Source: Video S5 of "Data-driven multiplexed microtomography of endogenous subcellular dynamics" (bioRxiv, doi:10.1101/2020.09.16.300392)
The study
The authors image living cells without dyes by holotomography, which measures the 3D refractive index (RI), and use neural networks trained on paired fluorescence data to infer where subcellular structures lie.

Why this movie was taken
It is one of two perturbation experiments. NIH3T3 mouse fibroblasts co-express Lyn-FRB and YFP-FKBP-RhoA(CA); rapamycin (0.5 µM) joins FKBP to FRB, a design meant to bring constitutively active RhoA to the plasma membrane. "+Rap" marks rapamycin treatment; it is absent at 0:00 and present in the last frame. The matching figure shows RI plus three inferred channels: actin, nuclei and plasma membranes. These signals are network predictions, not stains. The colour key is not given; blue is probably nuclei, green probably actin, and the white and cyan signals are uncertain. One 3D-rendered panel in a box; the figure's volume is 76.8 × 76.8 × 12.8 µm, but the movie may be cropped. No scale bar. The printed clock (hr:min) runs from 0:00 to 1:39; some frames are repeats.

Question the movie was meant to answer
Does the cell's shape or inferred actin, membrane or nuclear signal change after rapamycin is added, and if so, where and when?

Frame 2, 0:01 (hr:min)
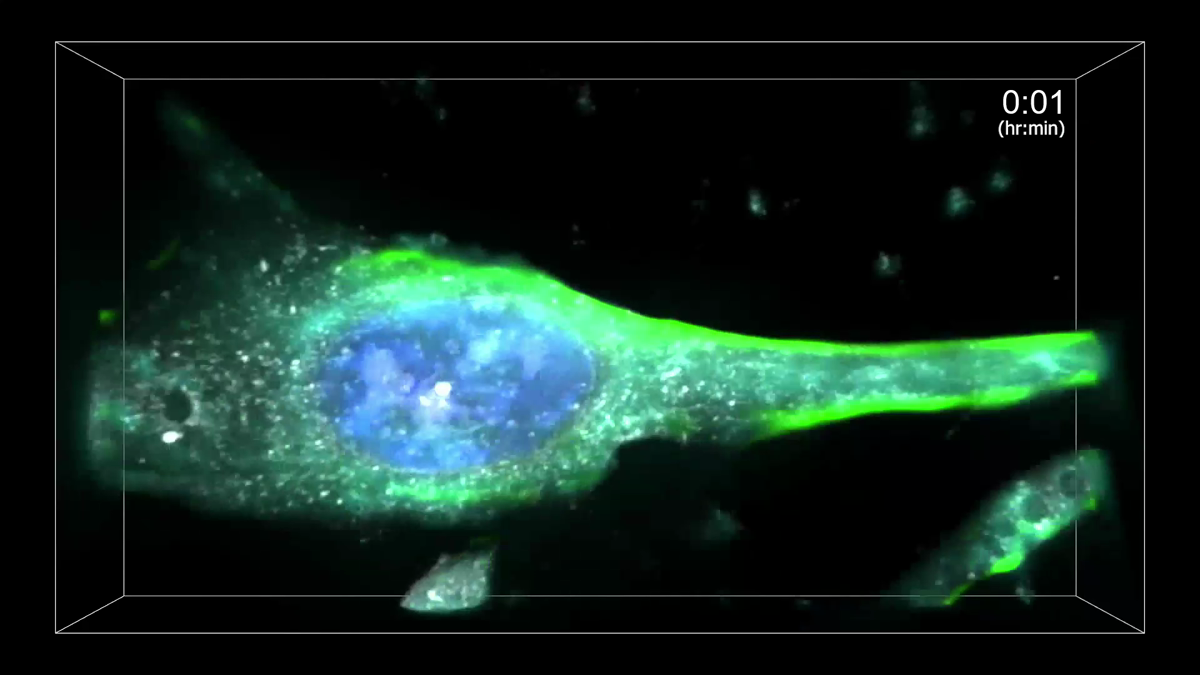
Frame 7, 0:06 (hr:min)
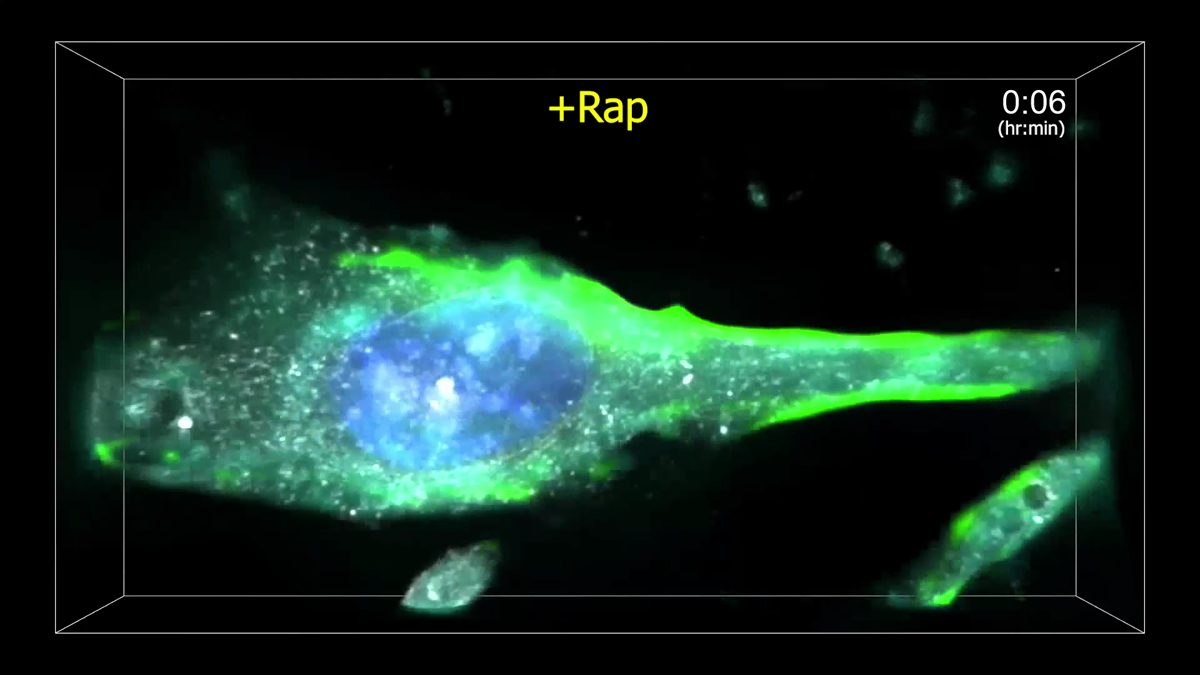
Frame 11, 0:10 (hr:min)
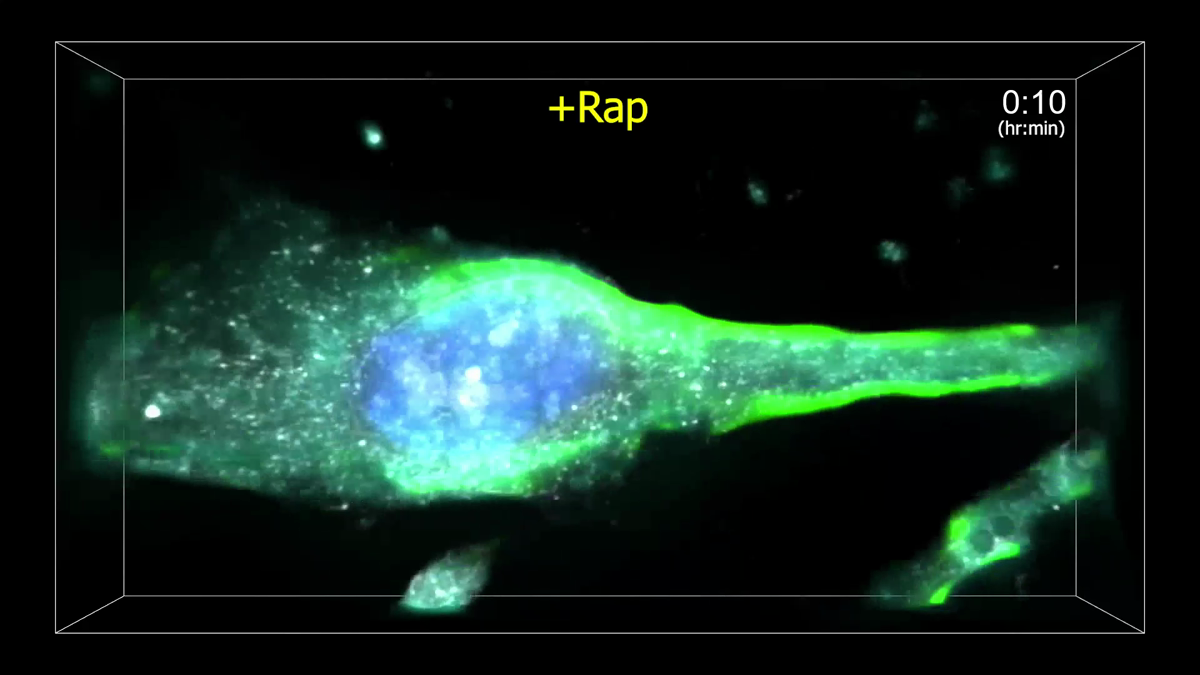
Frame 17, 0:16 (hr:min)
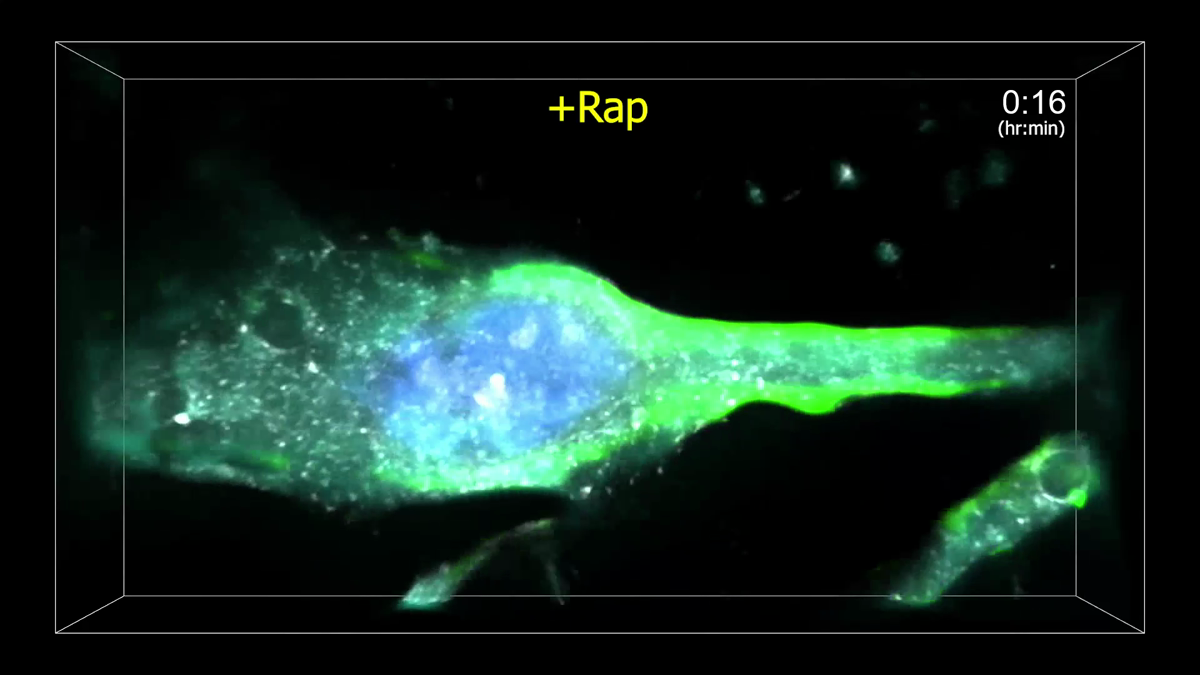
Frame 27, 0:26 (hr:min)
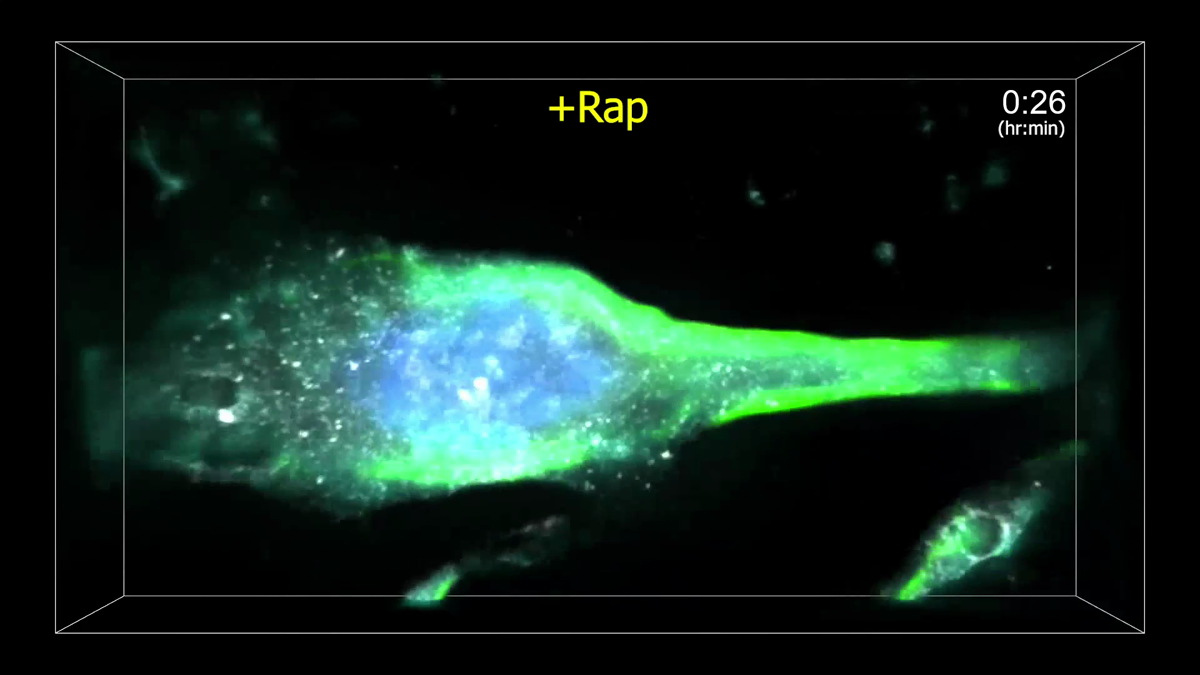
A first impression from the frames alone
Two separate cells share a slow strong-weak-strong pattern of inferred actin. Seen: both the process and the neighbour gain inferred actin at 0:01. Both lose signal from about 0:34: the neighbour and the process's lower flank go at once, and the upper flank follows by 0:39. Both stay low into the 0:40s, then are strong again by about 1:13-1:24. The main cell's perinuclear bands do not follow this pattern. Inference: either a common imaging factor (focus, RI background, normalisation) reaches thin structures first, or both cells carry the constructs and pass through similar contractile phases. The notes treat single shared steps as artefacts, but the long shared envelope is a separate observation.

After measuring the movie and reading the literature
Focus drift probably fakes a shared actin dip
Two neighbouring cells seem to lose predicted actin together, but 7 of 16 small spots lying outside the cells fade and return in the same minutes, so the shared dip is more likely an imaging problem, probably focus drift, than a shared cell response; what drives the later recovery is untested.

The tests that would settle this (z-registered tomograms, a real actin label, YFP, untreated fields) cannot be run here. What follows rests on one rendered movie with one pair of cells.

A fibroblast given rapamycin to recruit active RhoA should build stress fibres and contract. The first reader noticed that its long process and a separate neighbour lose and regain inferred actin together, and left open whether imaging or biology was responsible.

The shared dip is there. Over 51 new time points green excess correlates at r = 0.67 with no lag (p = 0.011 for this chosen pair). Process signal averages 35.5 before 34 min, 17.9 at 34-44 min and 32.6 after 58 min; the neighbour 9.7, 3.3 and 6.4. The perinuclear region does not follow (r = -0.14). The neighbour, however, was fading from 24 min, and agreement after 48 min is weak (r = 0.30, p = 0.13).

The strongest evidence lies outside the cells. Of 16 background peaks present at 24-32 min, 7 fall below a quarter of their brightness at 36-44 min and all 7 come back at 48-58 min; the other 9 keep at least two thirds. The clearest is a point-like speck, bright at 32 min, nearly gone from 34 to 44 min and back at 46-48 min. A simple gain change does not fit, since a peak of 189 is lost while one of 27 survives. Debris spacing also shrinks overall (scale 0.969 at 36-42 min relative to 4-8 min), as for objects receding in depth. I infer axial drift that removes thin near-substrate structures and spares the tall soma, about 70% likely as the main cause of the dip.

Several measurements go against it. One debris pair (d2-d1) does not shrink, another (speck-d1) does not shrink vertically, and spacing shows slow recession rather than a rebound. After the dip, granules, RI and membrane signal in the process stay low while inferred actin recovers, which a plain return to focus does not explain. The speck recovers before either cell, and correlation is still 0.44 after controlling for it. So the dip probably has an imaging cause; the mechanism is untested, and the recovery is left open.

The paper plots the main cell's part: Figure 3G shows actin and mass density lowest at about 41-43 min with a brief volume jump, and Figure 3F skips from 20 to 50 min. The text mentions only stress-fibre formation. Focus drift is a known hazard (PMC5943362); what is left is a caution that the 34-46 min stretch of this record should not be read as actin loss.

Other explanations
1. Another shared imaging change (RI background, reconstruction, non-negativity or clipping), about 12%. For: faint extracellular spots and both cells lose signal together; red r = 0.80 and blue r = 0.84 between cells. Against: 9 of 16 background peaks persist, including one of 27; d1 stays at 252-420. Perinuclear red dips only slightly, 72.5 at 32 min to 68.5 at 36 min, back to 72.1 at 40 min, which is a small mark in this rival's favour.
2. Patch-wise inference with instance normalisation, about 5% as main cause, possibly contributory. For: default patches are 256x256x64 voxels and overlap, so both cells may share one (inference). Against: no patch grid found; the spots appear to be lost at RI level, before inference (inference).
3. Shared biology: both cells pass through contraction, relaxation and re-contraction, about 8% for the trough and open for the recovery. For: residual r = 0.44-0.50; actin recovers in the process while RI and membrane signals do not. Against: 7 of 16 extracellular spots fade at the same time; neighbour expression is unknown; r = 0.30 after 48 min.
4. Chance agreement of two slow series, about 5%. p = 0.011 is for one selected pair; four other main-cell regions gave 0.14-0.67.
The jump at 0:01 is a separate event, before the +Rap label in the movie, though the figure calls the frames -1 and +1 min. Debris positions jump there too; handling or refocusing fits but is untested.

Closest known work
Nearest opened: PMC5943362 (passages). Focus drift in live-cell time-lapse needs correction; same problem, but bright-field yeast and no inferred actin. What is left here is only a specific instance: a dip in a published inferred-actin record that coincides with fading background spots. PMC5477492 (opened, passages): optogenetic RhoA drives actomyosin flow that reverses when recruitment stops; same pathway, but local and light-controlled, and no spontaneous dip shared by two cells in the passages read. PMC10411189 and PMC7380942 (abstract openings only): digital staining and out-of-focus artefacts; RhoA/Rac1 waves within migrating cells. No search result described this dip.

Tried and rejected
First speck tracker locked onto the grey box line (constant 339): redone. Cut edge of each cell at the right wall as a depth gauge failed because thresholding caught wall haze and the front line; its partial correlation is disregarded. Fixed debris box in a check lost its target. Patch seams: no clear grid. Neighbour granule counts are swamped by box-line pixels (inference). My first version relied on the two debris pairs that shrank and set d2 aside; d2 does not support contraction before its shape changed, so all pairs are now reported and the likelihood is lowered. It also said soma RI stayed at 72-73; it dipped to 68.5 at 36 min. Video S4 panel sums gave no control. S1 and S3 were not opened: described as a gallery and a large-field recording.

